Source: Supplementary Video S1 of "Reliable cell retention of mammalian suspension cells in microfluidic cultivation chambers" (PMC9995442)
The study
The authors build a PDMS-glass device in which square cultivation chambers lie between parallel supply channels, and test a chamber design with a PDMS blocking structure (barrier) in each entrance, using suspension-adapted CHO-K1 cells (Chinese hamster ovary).

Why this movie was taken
It documents manual cell seeding in the barrier design. A cell suspension is moved by syringe, and air is introduced by hand into the supply channels to direct flow through the chambers. No fluorescent marker is described; the image looks like phase contrast. One field of view: two numbered chambers (7 and 8), each with an entrance above and below, between two horizontal supply channels. Chambers are 200 × 200 µm and about 10 µm high; supply channels are 200 µm wide; the barrier is 27 µm wide with a 1.5 µm gap on each side. Frame interval and playback speed are not stated, and no clock or scale bar is visible in the two frames checked.

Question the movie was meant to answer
What happens to the cells, the air and the liquid in the channels and at the chamber entrances during manual loading?

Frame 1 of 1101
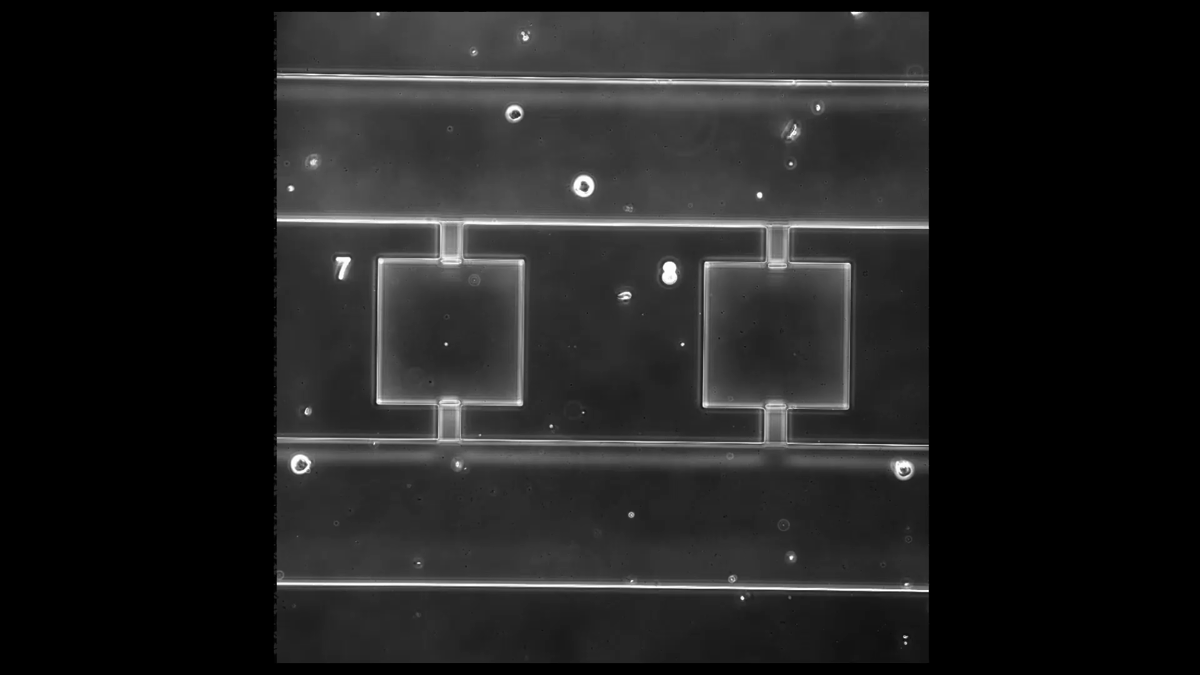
Suspension-adapted CHO-K1 cells are being brought to two culture chambers, each linked by a short entrance above and below to a supply channel. Suspension cells grow without spreading on a surface, so they round up under cortical tension and travel wherever the liquid carries them. Because the two channels run in parallel, medium can pass along them without crossing a chamber. Only a pressure difference between them drives flow through the entrances, and manually introduced air is meant to create it by raising the resistance of one path. The barrier's 1.5 µm side gaps pass medium but are far narrower than a CHO cell, typically 12–15 µm across, so entry probably requires the cell to deform, the soft PDMS to yield, or both. The movie tests whether hand-driven flow can achieve this.

For now the chambers are unseeded: neither holds a recognisable cell, only specks. Two round, phase-bright cells lie in the upper channel and two near the chamber-side wall of the lower one, among smaller particles that are probably debris. No air–liquid meniscus crosses either channel, so both are probably liquid-filled. The cells look round and unstreaked, consistent with little or slow flow, though one frame cannot establish motion or viability.

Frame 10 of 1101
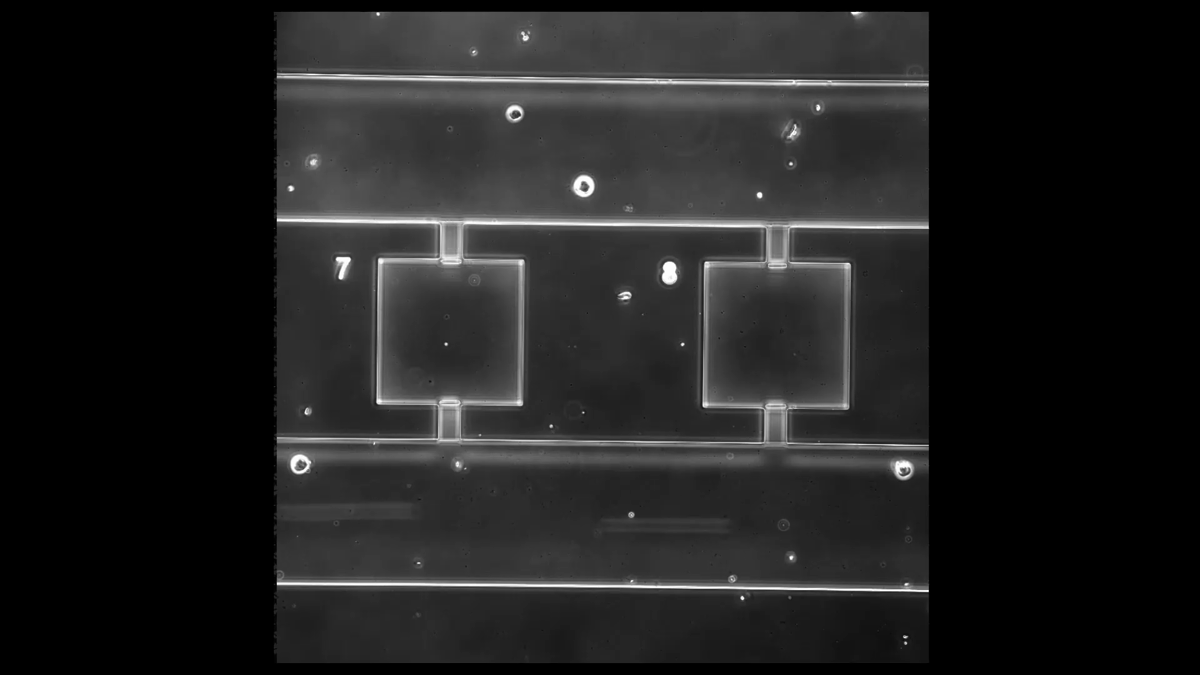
Medium is now driving suspended CHO cells rapidly along the lower channel. They pass as faint streaks near mid-channel, first one and later two, each about as wide as a cell with its phase halo. The complete streak spans nearly a chamber width, so that cell travelled well over 100 µm in one exposure. The streaks run parallel to the walls and do not bend toward an entrance, as expected when the open channel offers far less resistance than the barrier gaps. Both chambers remain without cells. A streak alone does not give flow direction, and with no known exposure time, speed cannot be calculated.

The four round cells have not moved, so the earlier suggestion of little or slow flow was wrong for the lower channel. Its two stationary cells are probably stuck to a surface near the wall, where flow is slower. No cells visibly travel in the upper channel, but that does not prove its liquid is still.

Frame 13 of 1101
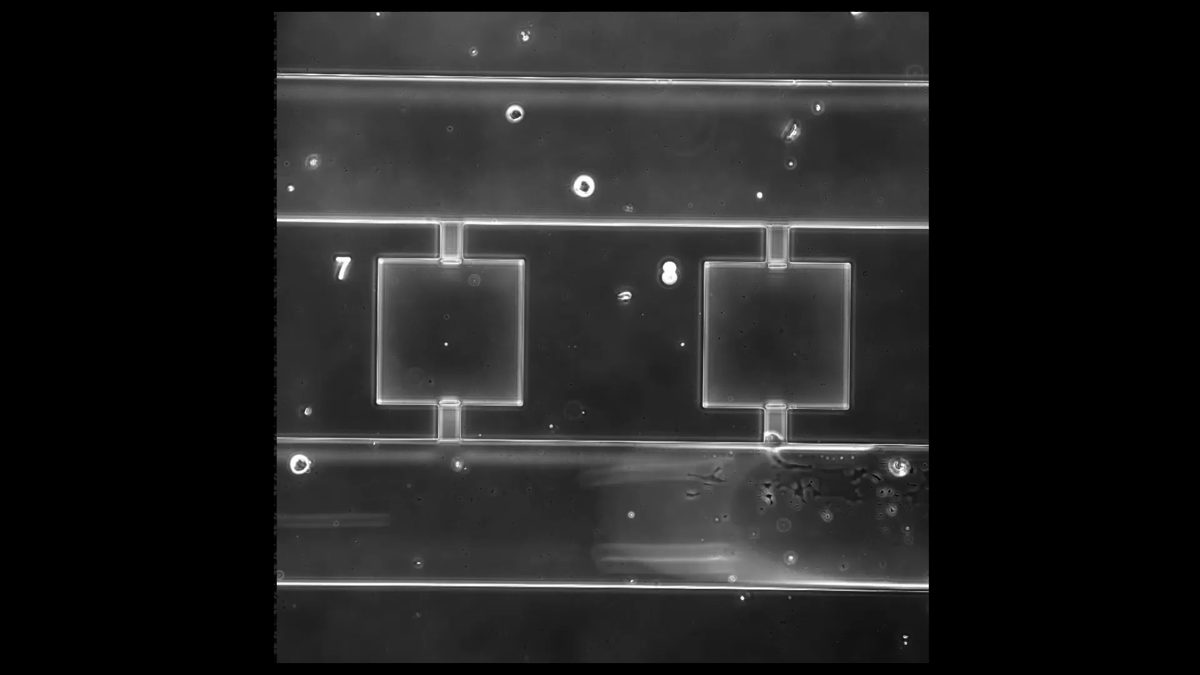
Air has entered the lower channel from the chamber 8 side and is pushing the medium toward chamber 7. Liquid filled this stretch before; now droplets and broken films mark where medium dewetted behind the passing meniscus. The front is smeared over about one chamber width, similar to the earlier cell streaks, so cells and air front probably travel together. This suggests the flow direction that streaks alone could not give. The meniscus is not stalled: this exposure is simply held over consecutive frames.

The cell stuck near chamber 8 resists the passing interface, shifting only slightly. Its altered halo suggests it now sits in a thin cap of residual medium, where surface tension pulls on it and evaporation could concentrate salts; viability cannot be judged.

A curved boundary has appeared just inside chamber 8's lower mouth as the front passed. It encloses a granular body of about cell size, so it is probably a CHO cell swept in and left there in residual liquid; a bare meniscus held by capillarity is possible but would not explain the texture. Neither chamber interior has gained cells, and the upper channel is unchanged.

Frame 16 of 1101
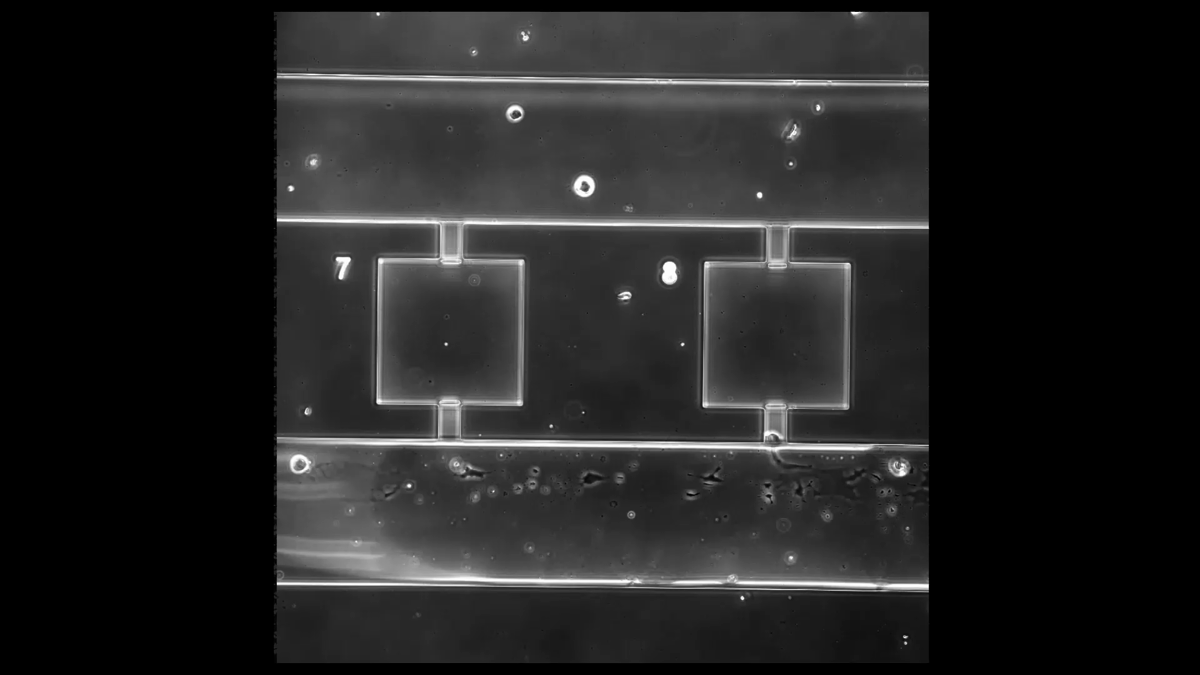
Air has pushed the medium out of most of this stretch of the lower channel. The meniscus has moved more than two chamber widths and passed chamber 7's lower entrance. The displaced medium leaves along the low-resistance channel while both chambers keep their earlier contrast, so they probably remain liquid-filled. Capillarity likely keeps air out of the narrow barrier gaps, where entry would cost much more pressure than moving along the open channel.

Cell-width streaks again accompany the front, supporting the idea that it sweeps suspended cells along, though smeared interface could contribute. The round cell beyond chamber 7 stays attached as the front reaches it, so its adhesion has so far withstood the interfacial pull. Behind the front, droplets persist, including liquid around the particle near entrance 7, and a wedge lines the far wall.

The boundary in entrance 8 persists with its granular content. Entrance 7, which has the same geometry and has also been passed by air, shows no equivalent, so a lodged cell remains likelier than a capillary meniscus alone. No cell has entered a chamber interior, and the upper channel's cells stay put.

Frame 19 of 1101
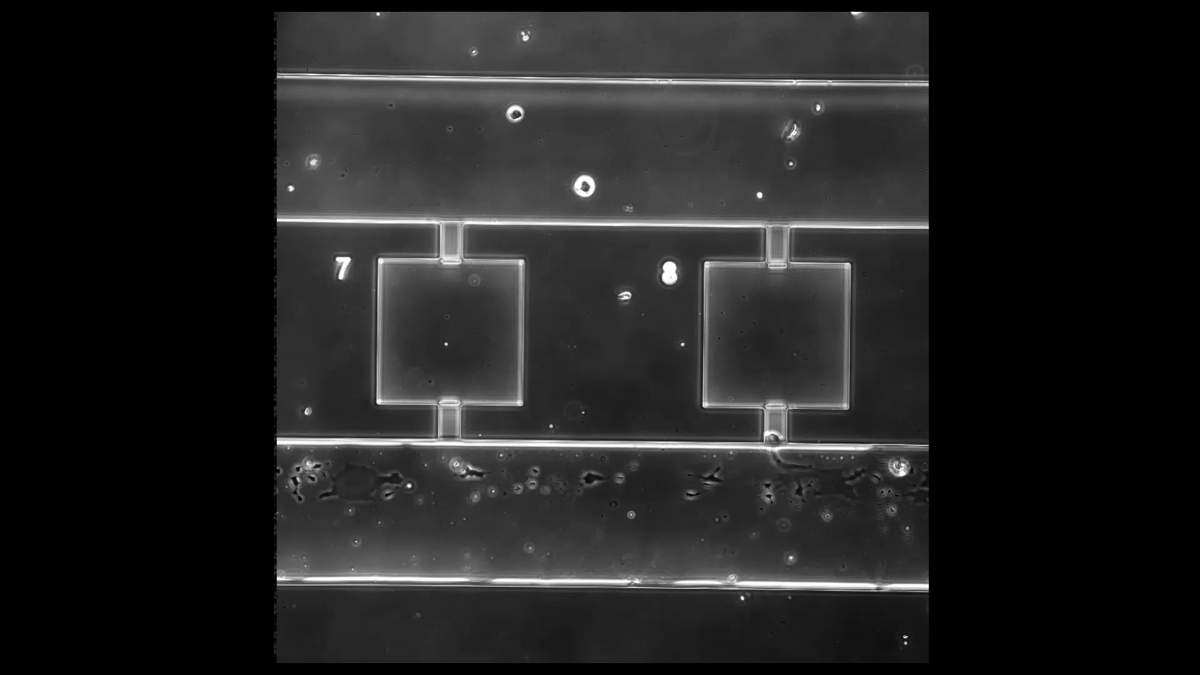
Air now fills the whole visible length of the lower channel, and its passage has probably torn away the round cell beyond chamber 7. That cell's bright ring is gone. What remains sits where a small particle touched the cell's chamber 8 side, so it is more likely that particle in a droplet than the cell itself, though a collapsed or lysed cell cannot be excluded. The cell had survived flow and the front's arrival, so the receding contact line probably pulled harder than shear did. The attached cell near chamber 8 still holds, so adhesion differs between these cells.

With the bulk medium gone, no streaks of moving cells remain. The residual liquid retracts into droplets and a rimmed patch near entrance 7, and the far-wall wedge has thinned into broken segments.

The chambers keep their contrast and still hold no cells. The boundary in entrance 8 has not moved, and the upper channel's cells stay in place, so there is no sign yet that air is driving flow through the barriers.

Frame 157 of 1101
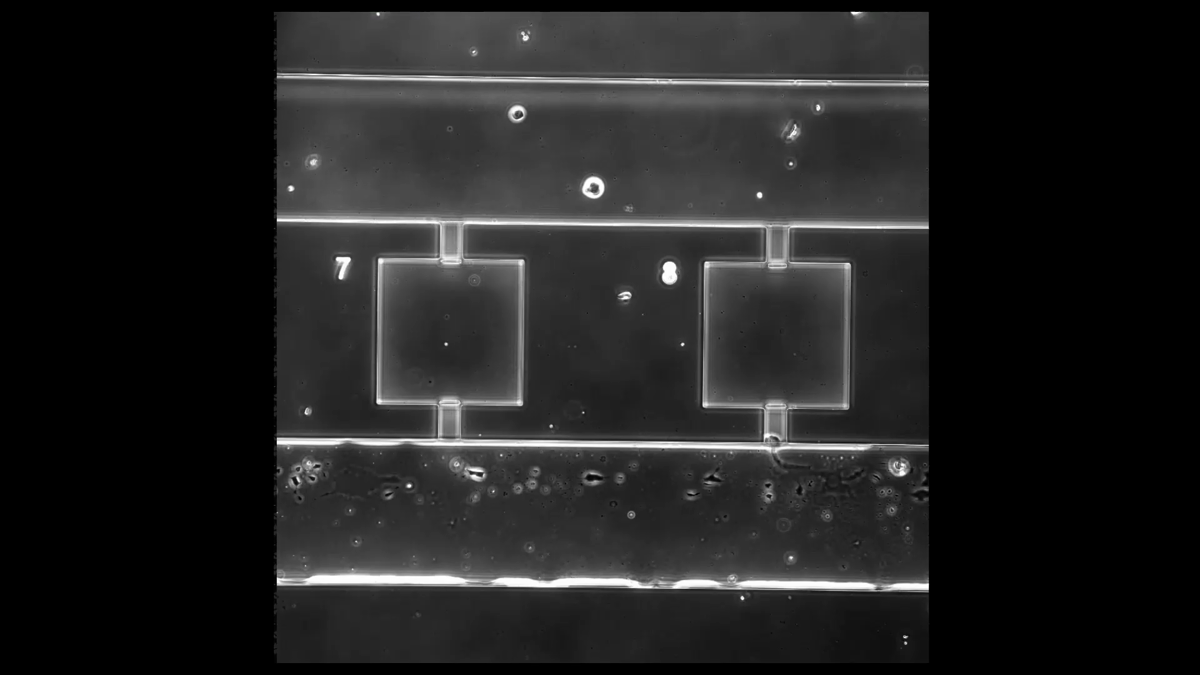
The upper channel's two round CHO cells have begun to creep, so a gentle push is probably acting on its liquid. Both have shifted toward the chamber 8 side, the one nearer the chambers by about one cell diameter and the other by only a few micrometres, while neighbouring particles stayed put. That rules out stage drift. Most of the larger shift came late in the interval. Because the cells sit at similar distances from their nearest walls, their unequal movement probably reflects different adhesion. Earlier I called them fixed; they are better seen as loosely held.

In the air-filled channel, residual medium redistributes. Films and the rimmed patch near entrance 7 shrink or fade, while liquid wedges thicken along the far wall, mostly early, and later appear on the chamber-side wall too. Capillary wicking into corners probably drives this, with evaporation contributing. The cell near chamber 8 still holds. Both chambers remain cell-free, and the boundary in entrance 8 is essentially unchanged, so nothing shows flow through the barriers yet.

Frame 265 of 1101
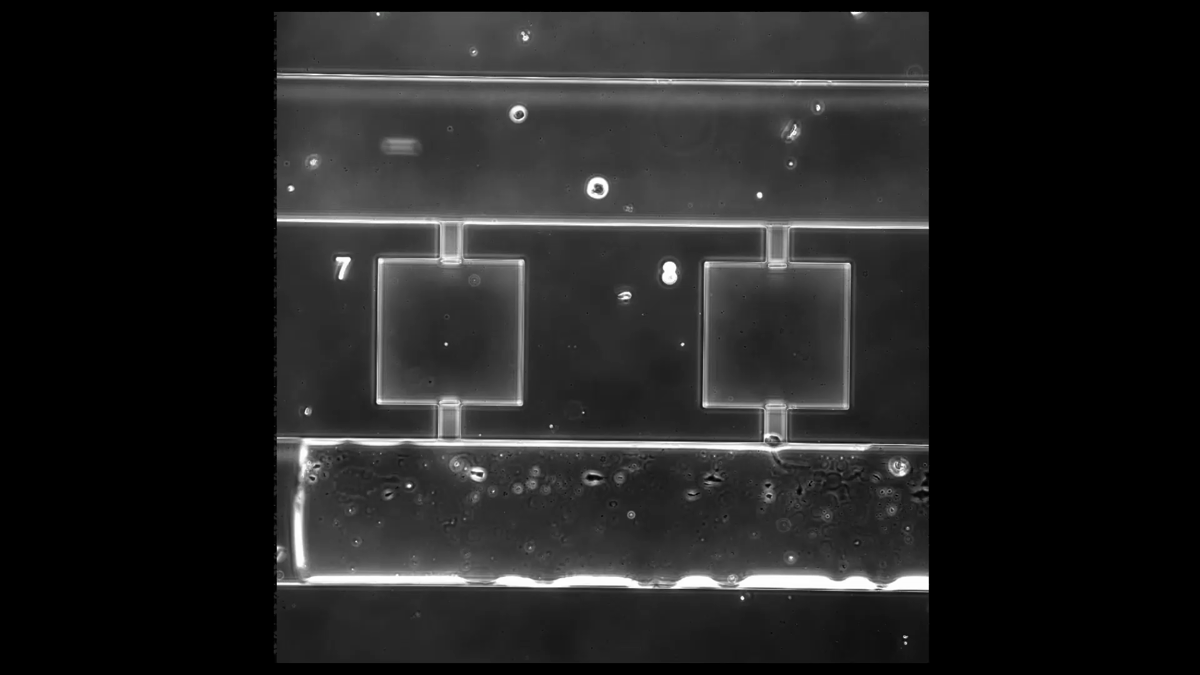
The upper channel's medium is now clearly carrying suspended CHO cells, which supports the earlier inference of a gentle push. Their streaks stay parallel to the walls, so the cells bypass the entrances. A long streak appears early, while later ones are shorter, suggesting slower flow if exposure is constant. In between, one cell catches briefly beside the attached cell above chamber 7, then leaves toward chamber 8. Meanwhile, the loosely held cell nearer the chambers shifts toward chamber 8 by about 12 µm, then springs back about 5 µm. Specks in the same medium keep moving toward chamber 8 during that return, so the flow probably slowed without reversing and the cell's stretched attachment recoiled. Uneven hand pressure or a compressible air plug could cause the slowing.

Late in the interval, medium re-enters the lower channel from the chamber 7 side. Its meniscus bows toward the liquid, consistent with wetted walls, and is sharp enough to be slow or paused. Air still covers both lower entrances. The chambers remain cell-free, and entrance 8's boundary persists.

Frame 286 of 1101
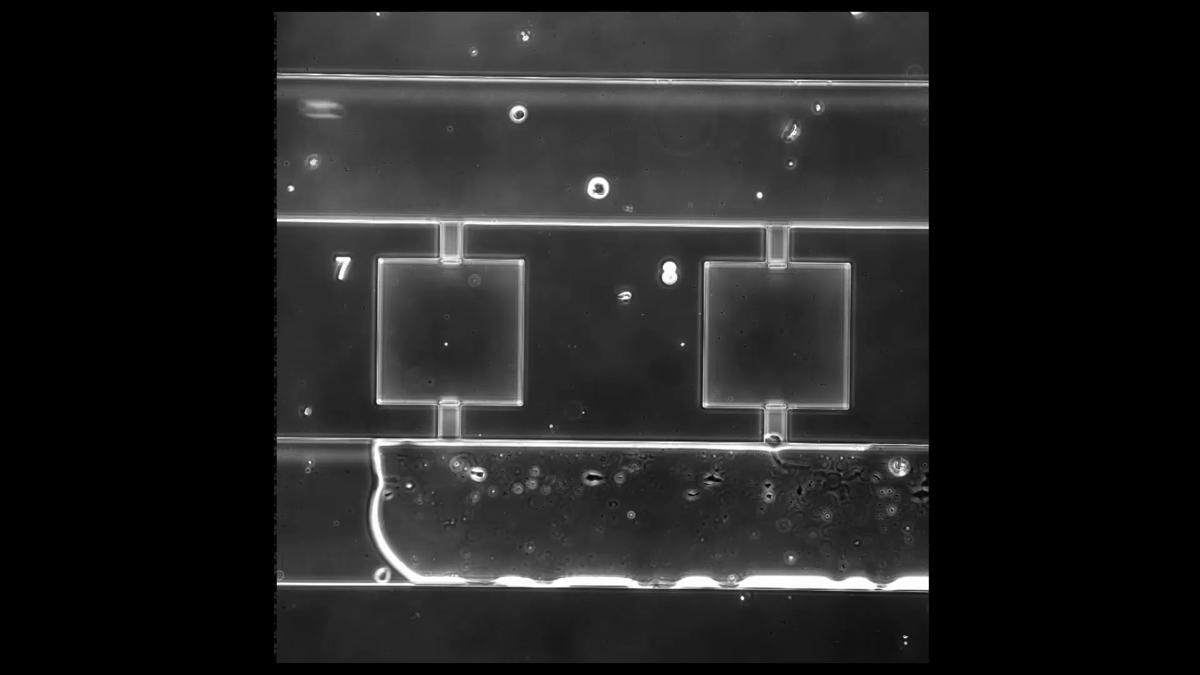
Returning medium is rewetting the lower channel and carrying a CHO cell back with it. The meniscus advances about 120 µm toward chamber 8, fastest early and then at a crawl. It first runs ahead along the far wall, probably because it merges with the liquid wedge left there. It later kinks as it meets droplets near the chamber-side wall, which join the bulk liquid. A round cell follows just behind the interface near the far wall, streaked at first and then sharply imaged as the advance slows. It stays in the liquid and passes no entrance.

In the region where the attached cell beyond chamber 7 was lost, only small particles reappear, supporting the view that it was torn away.

In the upper channel, one cell crosses toward chamber 8 and another enters behind it, so flow there continues in one direction. Both channels now flow the same way, which by itself does not push cells across a chamber. Air still covers both lower entrances, entrance 8's boundary persists, and the chambers remain cell-free.

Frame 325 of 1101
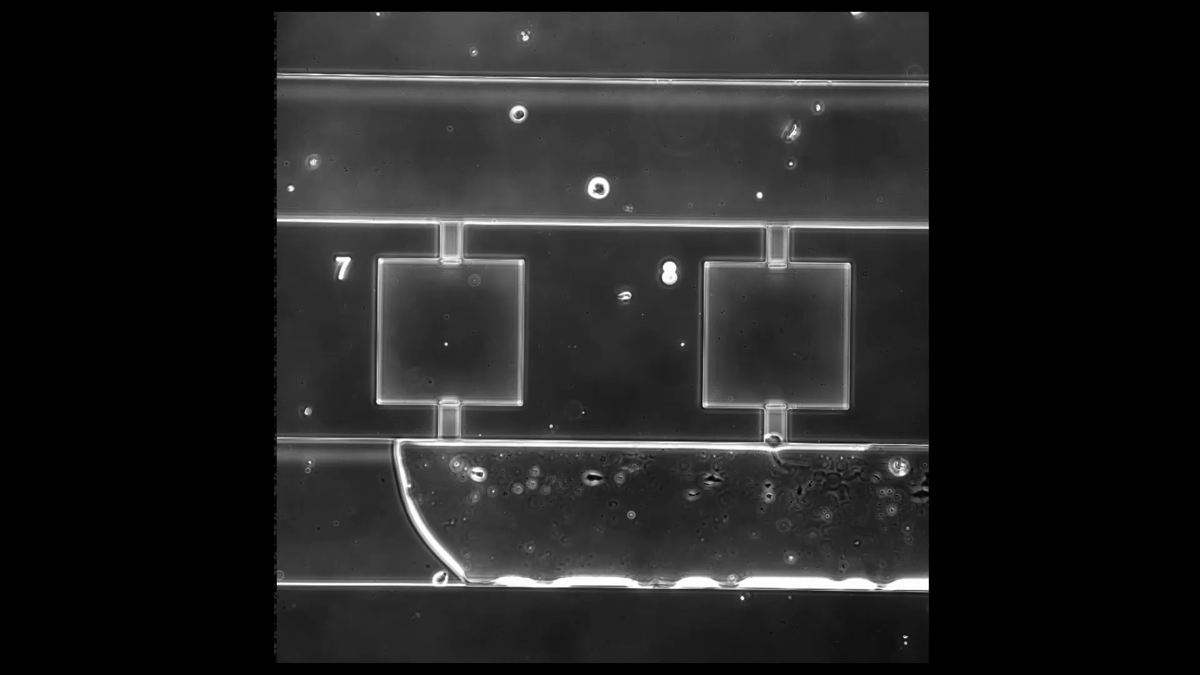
The returning medium keeps creeping into the lower channel and then almost stalls, while the upper channel still carries cells freely. The meniscus advances mainly in the first half of the interval, and its far-wall edge moves about twice as far as its chamber-side edge. The interface therefore becomes more slanted, consistent with wetter far-wall corners and contact-line pinning near the chamber side. It absorbs the droplets that had kinked it, then meets a small particle.

The suspended CHO cell follows the far-wall flow for roughly 80 µm, slightly gaining on the interface and slowing with it. It ends opposite entrance 7 but nearly a channel width away, with air still covering that entrance.

In the upper channel, one streaked cell crosses toward chamber 8 at nearly constant speed, bypassing both entrances. Because that flow does not slow in step, the lower stall probably reflects pinning or resistance from the air plug rather than a shared loss of drive. Any resulting pressure difference produces no visible entry; both chambers remain cell-free.

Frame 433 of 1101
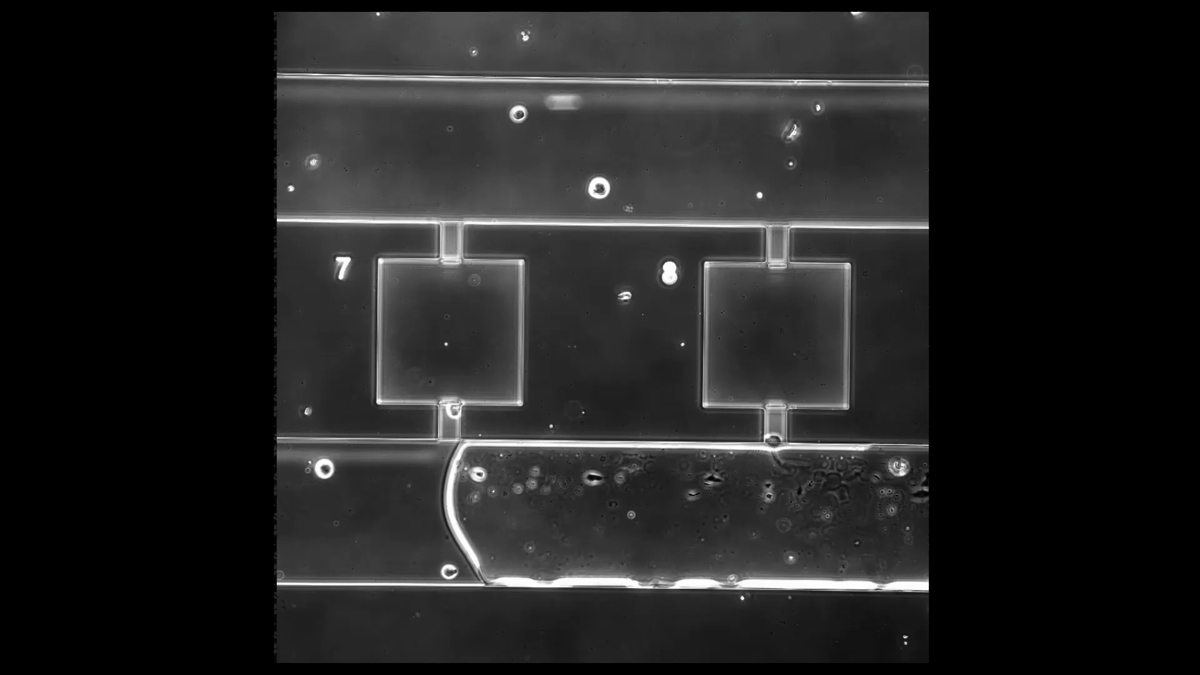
The returning medium rewets chamber 7's lower entrance and carries a CHO cell into it, the first visible sign of flow toward a chamber. The chamber-side contact line frees itself and advances about 85 µm, over three times farther than the far-wall edge, crossing the entrance late in the interval. A second suspended cell, creeping near the far wall until then, turns diagonally toward the mouth and ends at the entrance's chamber end. Its crescent-like outline may indicate deformation against the barrier, but overlapping wall contrast could produce it.

Between these last moments the meniscus barely moves. Liquid therefore has another exit, probably through chamber 7 toward a lower-pressure upper channel, while the air plug resists flow onward. A third cell follows near the chamber-side wall. The first stays near the far wall, moving about 15 µm, away from the strongest entrance flow.

The earlier lack of entry therefore probably reflected air covering the mouth. Air still covers entrance 8, whose boundary persists. Both chamber interiors remain cell-free.

